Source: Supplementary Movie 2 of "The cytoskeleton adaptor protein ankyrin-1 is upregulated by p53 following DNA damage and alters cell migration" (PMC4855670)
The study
The authors work mainly with MCF10A cells, a non-tumorigenic human breast epithelial line. They deplete ankyrin-1 with siRNA, with or without DNA damage from etoposide (a topoisomerase II inhibitor), and test the effect on cell migration, among other things.

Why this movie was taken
It is one of four wound-healing (scratch) movies. Cells were transfected with control or ANK1 siRNA, treated the next day with DMSO or 25 µM etoposide for 24 h, grown to confluency and scratched in a line with a 10 µl pipette tip. The condition is not given in the caption or frames; it is probably one without etoposide, possibly ANK1 siRNA with DMSO, but this is unsure. Single panel, phase contrast, ×5 magnification, no fluorescent marker. Images were taken every 10 min, with monitoring described as 48 h; many frames in the file are repeats. No clock or scale bar is printed in the frames seen.

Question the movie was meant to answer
How do the cells on either side of the scratch behave over time, and does the width of the gap change under this condition?

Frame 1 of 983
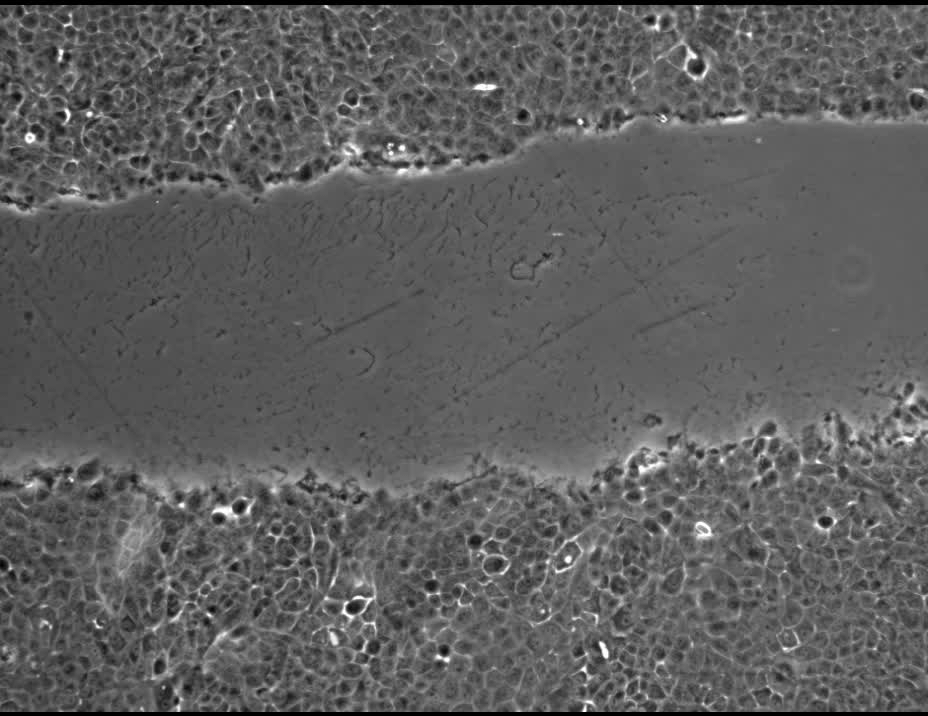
The system is a confluent sheet of MCF10A breast epithelial cells, freshly split by a pipette tip into two facing fronts. In such epithelia, cadherin junctions couple neighbours to one another, while integrins and actomyosin give each cell traction on the substrate. Wounding normally frees the edge cells from contact on one side. They then extend Rac- and Arp2/3-driven lamellipodia, helped by EGF-receptor/ERK signalling, and pull the rows behind them into the gap. Ankyrin-1 links membrane proteins to the spectrin-actin cytoskeleton, so its loss could alter adhesion, traction or polarity; the experiment asks whether that changes closure, with or without etoposide damage.

Here the sheet has been injured but has not yet visibly responded. Behind both edges the cells are small, polygonal and tightly packed, a density that fits an undamaged, proliferating culture but does not identify the siRNA. The margins hold dark, rounded or crumpled cells and clumps, probably torn or retracted by the tip, and no broad lamellipodia can be resolved. The gap contains no intact spread cells, only short threads and fragments, probably cell or matrix remnants, so any later filling must come from the flanking sheets. Scattered bright, rounded cells within them could be dividing or dying; one frame cannot distinguish these.

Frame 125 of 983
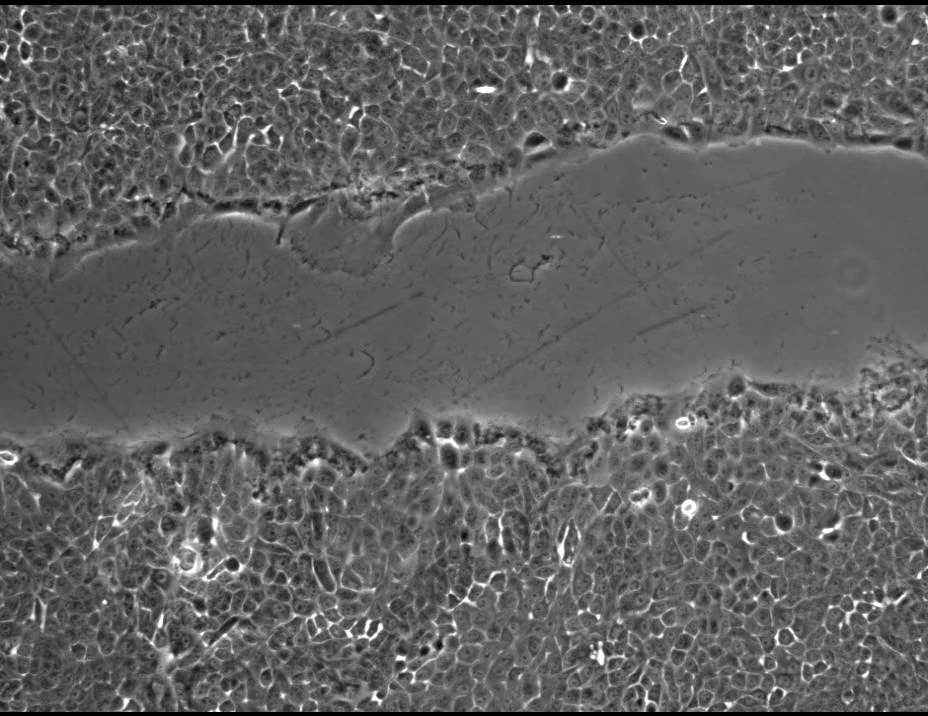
Both epithelial sheets have begun closing the wound by collective migration, narrowing the gap by roughly a quarter to a third through its left and middle parts and by about a fifth toward the right. Fixed threads in the gap keep their positions, so the cells truly moved.

The start was slow, consistent with edge cells needing time to recover and polarize. The upper front then pushed out a broad, thin lamella, probably by Arp2/3-driven actin assembly, with dark remnants collecting at its rim. Smooth, concave edges beside it suggest tension between protruding regions, perhaps from actomyosin cables, though phase contrast cannot show these.

The lower front advances more evenly, still carrying its debris. Behind it, cells now look larger and flatter with clearer nuclei, while remaining joined. Spreading and traction through intact junctions therefore probably contribute more here than division. Migration is clearly active, but without a matched control its speed says nothing about ankyrin-1.

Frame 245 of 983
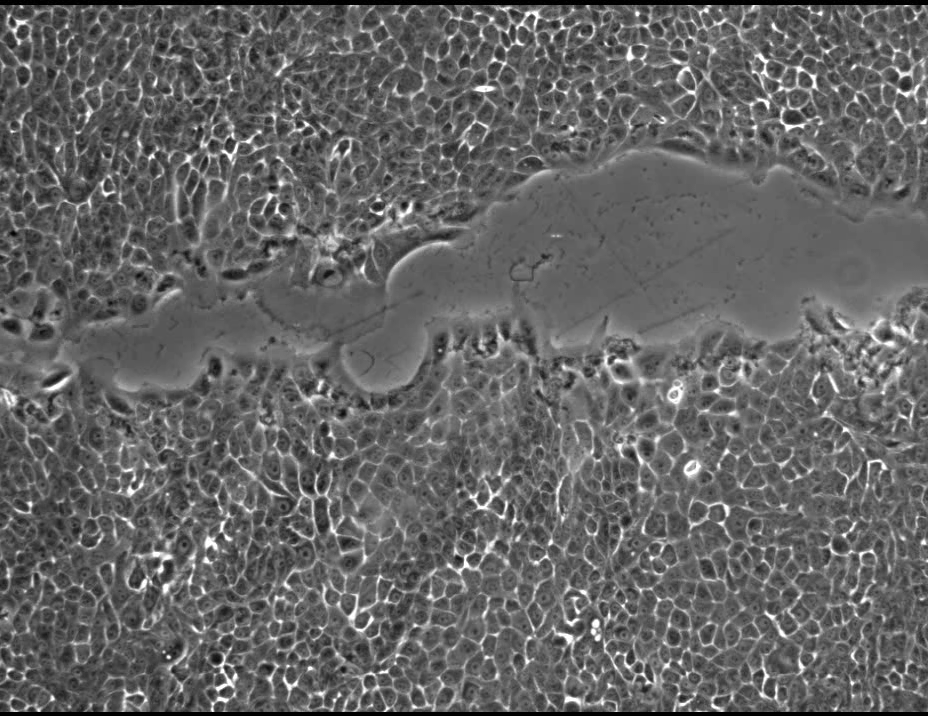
The two sheets are now making first contact, so the wound is starting to seal from its left end. Lamellae from the opposing fronts have met there, and the upper sheet's broad lamella appears to touch the lower front further along, nearly pinching off a small pocket. In other epithelia, such contact halts protrusion and starts cadherin junctions; these frames cannot show whether junctions have formed.

Advance is fairly steady but locally uneven. The lower sheet has pushed out a blunt, multicellular projection beside a smooth, lagging bay, while the deepest part of the upper margin has barely moved. This fits groups of protruding cells pulling on neighbours, with tensed, probably actomyosin-rich edges between them. Gap debris vanishes as lamellae overrun or sweep it up.

Cells behind both fronts stay joined, and some in the lower sheet are stretched toward the wound, supporting traction through junctions. A few paired dark cells could be recent daughters, but division remains unproven as a contributor.

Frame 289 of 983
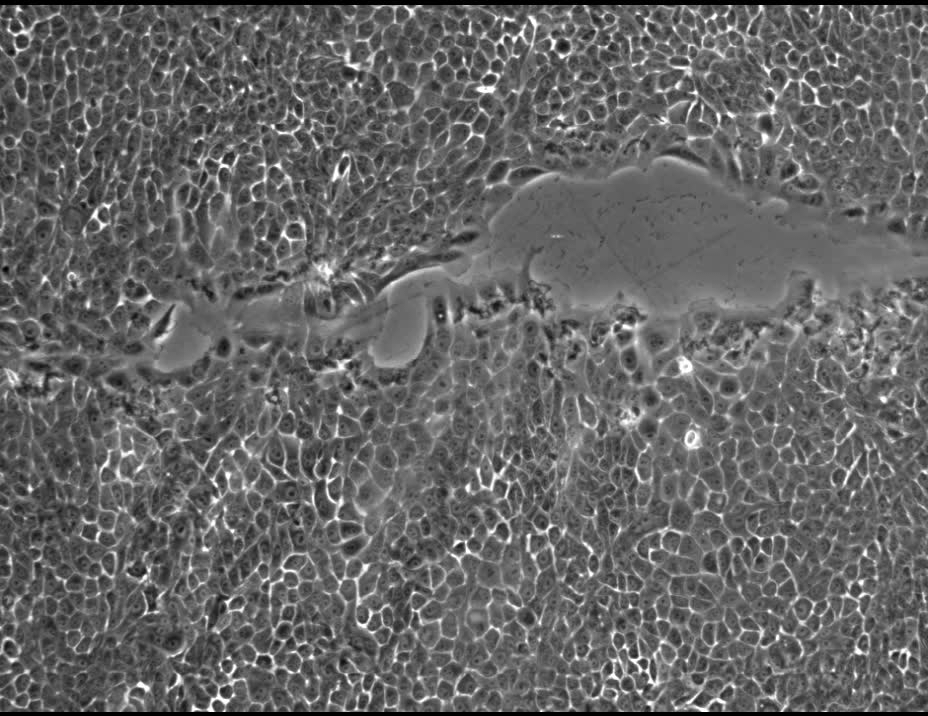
The two sheets are sealing the wound from both ends, leaving separate openings. On the left, the seam has spread along the former gap as opposing lamellae met and filled the middle of that stretch. This isolates one small pocket and leaves another almost cut off from the main gap. On the right, where closure lagged earlier, the fronts now nearly touch.

The pockets keep smooth, concave rims and shrink mainly as neighbouring lamellae advance from the side. An edge cell beside the leftmost pocket has become narrow and lies along its rim. Both features fit tension along the margin, possibly from actomyosin, though the rim itself is closing little on its own. In the main opening, the lower front has advanced more than the deepest upper margin.

Several edge cells rounded up and turned bright; those near the left seam appeared paired, then lost that shape. This probably reflects mitosis, but death is possible, and migration still accounts for most of the closure.

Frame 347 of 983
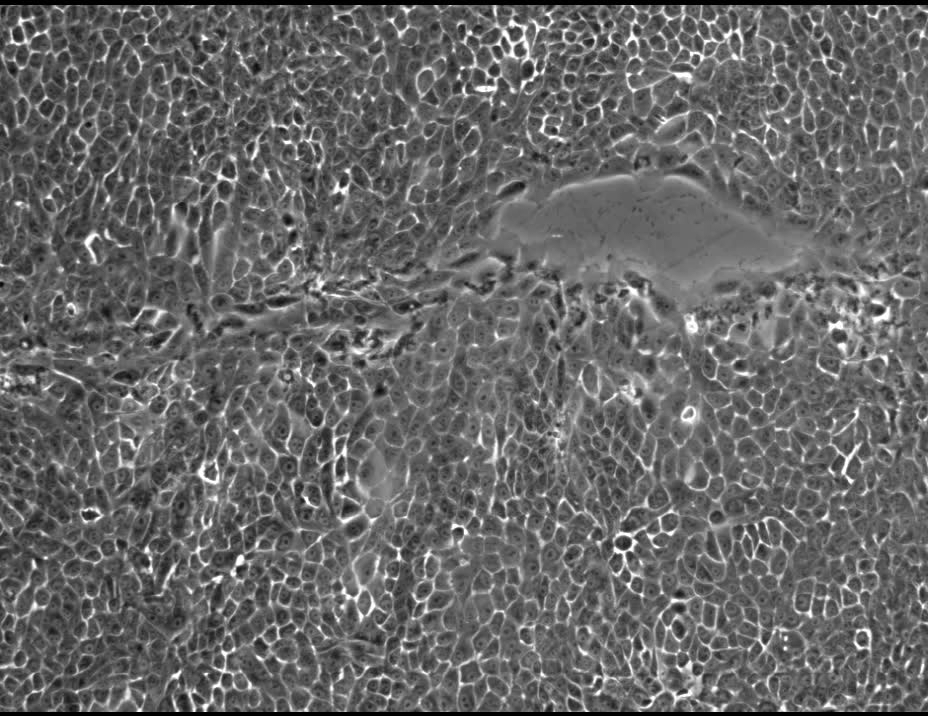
The two sheets have now joined along most of the wound, reducing the open substrate to one lens-shaped hole enclosed by cells. Neighbouring cells spread into both small pockets from their sides, closing the leftmost first. On the right, the touching fronts zipped inward, and the main opening has lost roughly half its area. The former left gap is now a seam of narrow cells and trapped debris, with no obvious crossing of one sheet over the other. This fits contact stopping protrusion, though junctions remain unproven.

The lower sheet still does most of the advancing. Persistent bright bodies carried in it moved toward the wound, the one nearer the edge farther than those behind, as expected if pulling is strongest at the front. The main upper arc barely moved and retains elongated cells along its rim, so any contractile cable there is closing the hole only weakly. The arc to its right did come down, about half as far as the lower front, so the upper sheet is not simply stalled.

Other cells behind the lower front rounded briefly, then flattened, probably through mitosis; the persistent bright bodies are more likely dying cells or remnants.

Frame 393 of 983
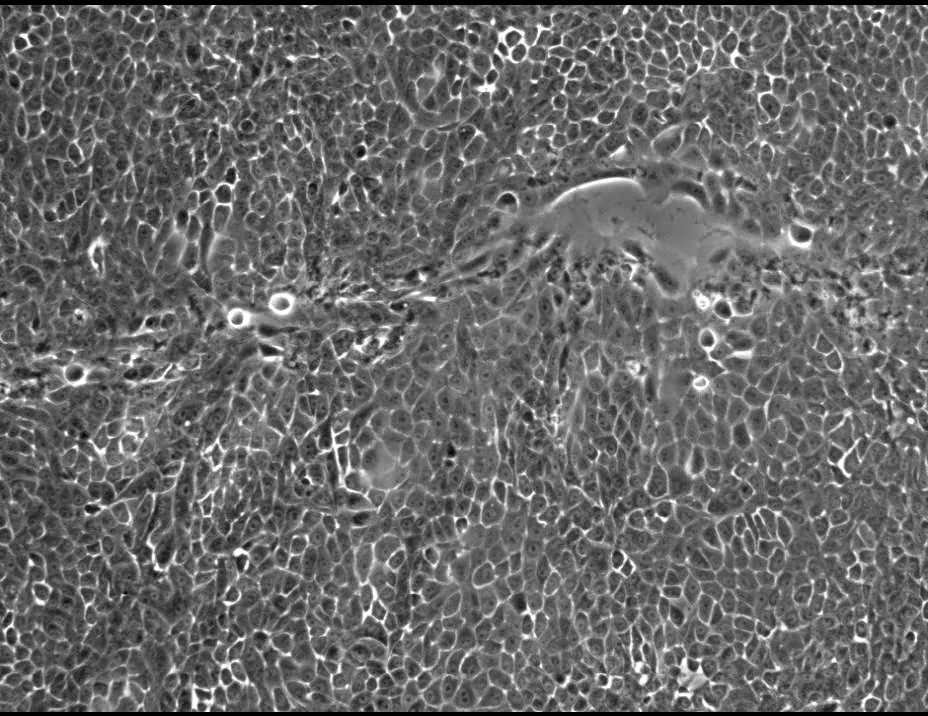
The remaining hole is closing from its ends and lower side, having lost more than half its area, with the lower sheet still advancing most. At the left end, cells from both sheets stretch toward the opening as their margins meet, while a thin lamella narrows the right end. The main upper arc stays smooth and almost stationary, so contraction there, if any, adds little. The next arc to the right keeps creeping in, and where the two arcs meet a small protrusion has started into the hole, so the upper front can still crawl.

The pull still fades with distance into the lower sheet: rows at the front moved about four times as far as rows deepest in the field. Front cells are therefore still being drawn out from those behind them, as expected if traction is made mainly near the free edge and passed back through junctions.

Narrow cells in the left seam abruptly became round and bright, and an elongated cell at the hole's upper-left rim rounded more gradually. Others rounded near its right end and behind the lower front. Mitosis is likely, but no division is resolved, and detachment or death remains possible.

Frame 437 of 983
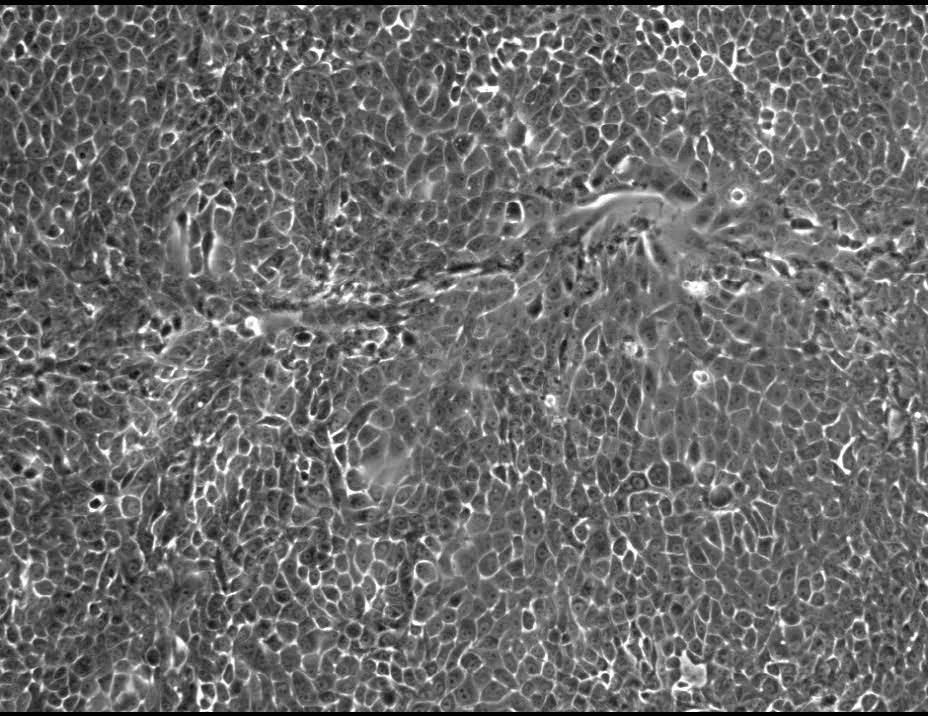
The two sheets have almost sealed the wound, leaving only a shallow sliver under the main upper arc. Cells at the right end spread inward and filled the smaller neighbouring arc, merging the two scallops into one rim. Lamellae thinned the left end while lower-front cells, now drawn out and fanned toward the opening, kept rising. The main upper arc, nearly stationary before, has now come down about as far as the lower rows rose. Crawling from the sides and below still fills the hole, but the upper rim has become an active partner; late contraction of the tensed edge, or crawling once neighbouring cells closed in, could each explain its release.

Division now has better support: a rounded cell behind the lower front became a closely apposed pair that flattened, another at the hole's right end did the same, and a further pair appeared in the upper sheet. Several rounded cells in the left seam also lost that shape, although one bright body persists there and could be dying. The sheet therefore seems to cycle while migrating, but these few events would add little to filling the gap. The older seam remains a line of narrow cells and debris, so the sheets have met without obvious mixing.

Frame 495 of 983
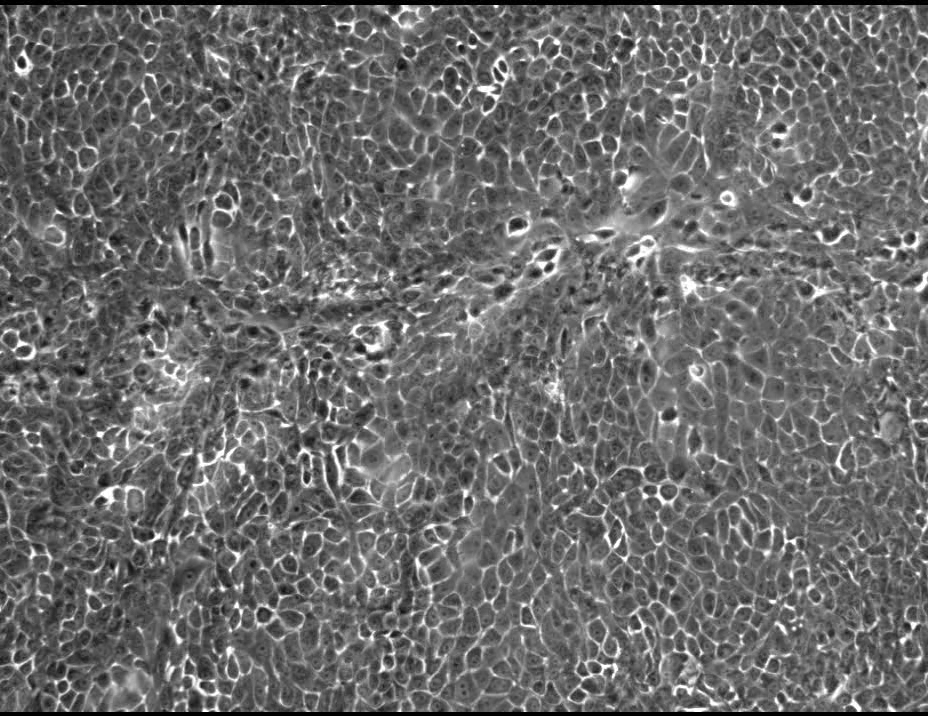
The two sheets have now sealed the wound, with no open substrate left. The last sliver under the upper arc filled as thin lamellae met, and the rim's bright outline faded, as expected when a raised free edge is replaced by cell-cell contact.

Once joined, the closure site reversed. Its band of debris, carried upward by the lower front until early in this interval, sank back by about two cell widths while the upper sheet kept coming down. The stretched lower fan is therefore recoiling, or the upper cells, drawn out toward the seam, are pulling it after them. Rows farther back in the lower sheet still advance, only somewhat more slowly, so the region below the seam has begun to compress rather than simply stop. Contact removes the free edge that drove the pull; new junctions probably carry the load between sheets but remain unseen.

Rounding became frequent along the fresh seam. Several cells there rounded and then became close pairs, one right at the closure point, supporting division among recently stretched cells. A round cell just above the seam stayed round throughout, nearly three hours, while neighbours finished in about an hour or less, so arrest or extrusion is possible. This condition permits full closure, but without a control ankyrin-1's effect is unresolved.

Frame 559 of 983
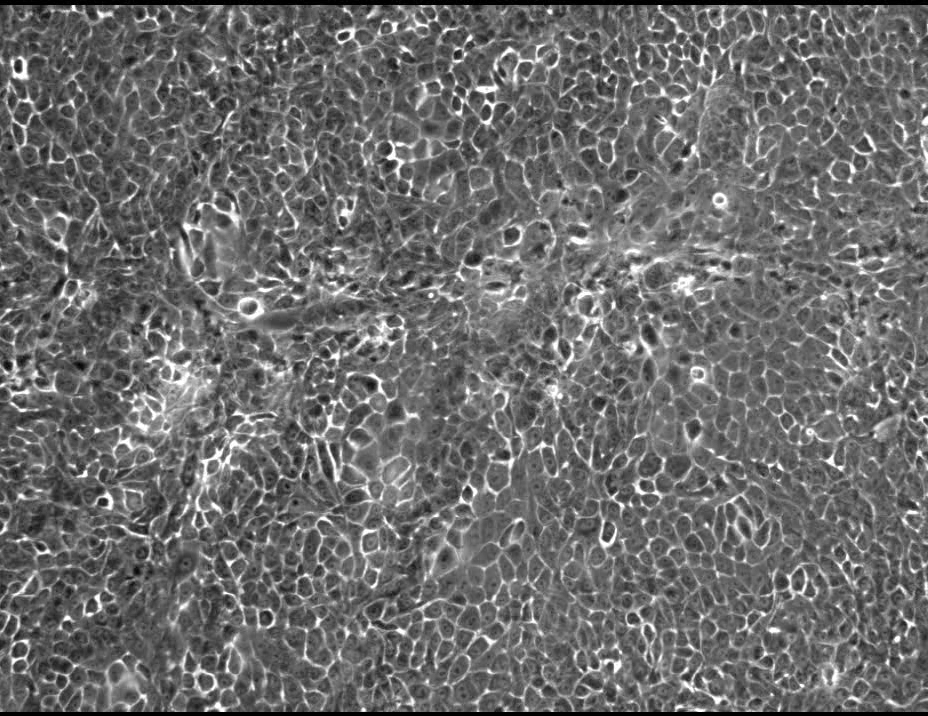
The joined sheet has almost stopped migrating and is remodelling the closure site into ordinary epithelium. What movement remains converges: upper cells and the rows just below the seam drift slowly downward, while deeper lower rows still creep up toward them. This squeezes the region that was stretched during closure and would itself help restore its density. The persistent bright bodies scarcely move, as expected once no free edge remains to drive crawling. Below the seam the fan of stretched cells has largely given way to shorter, polygonal cells; above it, streaked cells still point toward the closure site, so tension is relaxing unevenly.

Division probably helps here: several cells at the closure point rounded almost together early in the interval, then gave way to dark, close pairs that flattened. In other epithelia, stretch promotes mitosis through Piezo1 and ERK [PMC10530101], and the loss of crowding at a wound edge can also restart cycling. Either could explain this cluster, but neither is tested here.

The round cell above the seam never flattened while those neighbours finished, making arrest, death or a loosely attached cell likelier than normal mitosis. The older left seam still holds debris and elongated cells, so its repair remains incomplete, and a cell beside it has newly rounded.

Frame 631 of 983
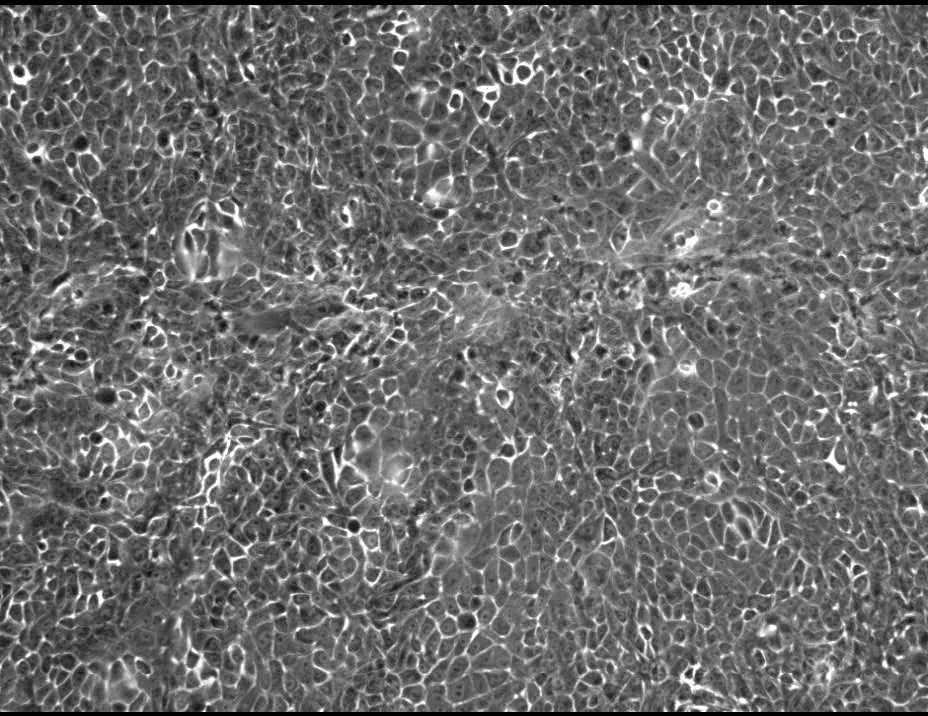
The joined sheet is still restoring ordinary epithelium, now mainly by dividing and rearranging rather than migrating; its persistent bright bodies shift very little. The cells just below the closure point have become smaller and more numerous, as expected if divisions fill the stretched region and restore its density.

Several rounded cells support this. The newly rounded cell beside the left seam soon lost that shape, another below the right seam gave way to a dark pair, and a pair deep in the lower sheet flattened. In the right seam itself, a cell beside a bright body rounded, split into a close pair and flattened. An elongated cell in the stretched region just below the long-lived round cell has rounded and is starting to look double as the interval ends, whereas the round cell itself stayed round, further favouring arrest, death or loose attachment.

Relaxation is uneven: a striated fan of stretched cells remains, and has become clearer, above the right seam. A few patches away from the seam have blurred and gained halos, probably because cells are lifting through crowding or trapped fluid, although local focus could contribute.

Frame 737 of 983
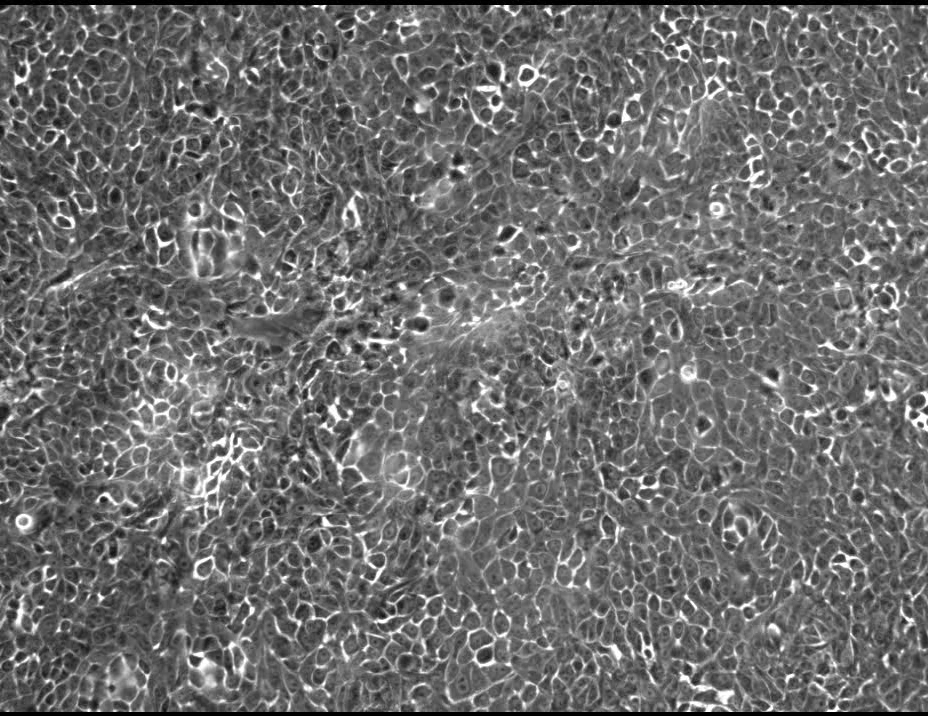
The joined sheet continues to mature in place, with division and local rearrangement rebuilding the epithelium while migration stays minimal; the bright bodies that remain move only slightly. Tension now appears to be easing above the right seam: the striated fan that had become clearer there has largely given way to polygonal cells, and the dark line of the seam is harder to trace. One of the fan's own cells divided early in the interval. The rounded cell just below the long-lived round cell split into two dark daughters that separated and flattened within about an hour, so division added cells exactly where the sheet was drawn out. Repair is slower elsewhere, since streaked cells remain near the middle of the old wound and a broad, smooth cell or patch still lies among narrow cells in the left seam.

Cycling also continues near the central seam, where a cell below it rounded, became a close dark pair and then merged into the flat sheet, a sequence that strongly supports mitosis. The round cell above the right seam remains round, an increasingly clear contrast with the divisions beside it.

Some raised, blurred patches have softened while others persist, so lifting may be partly reversible, though focus could contribute.

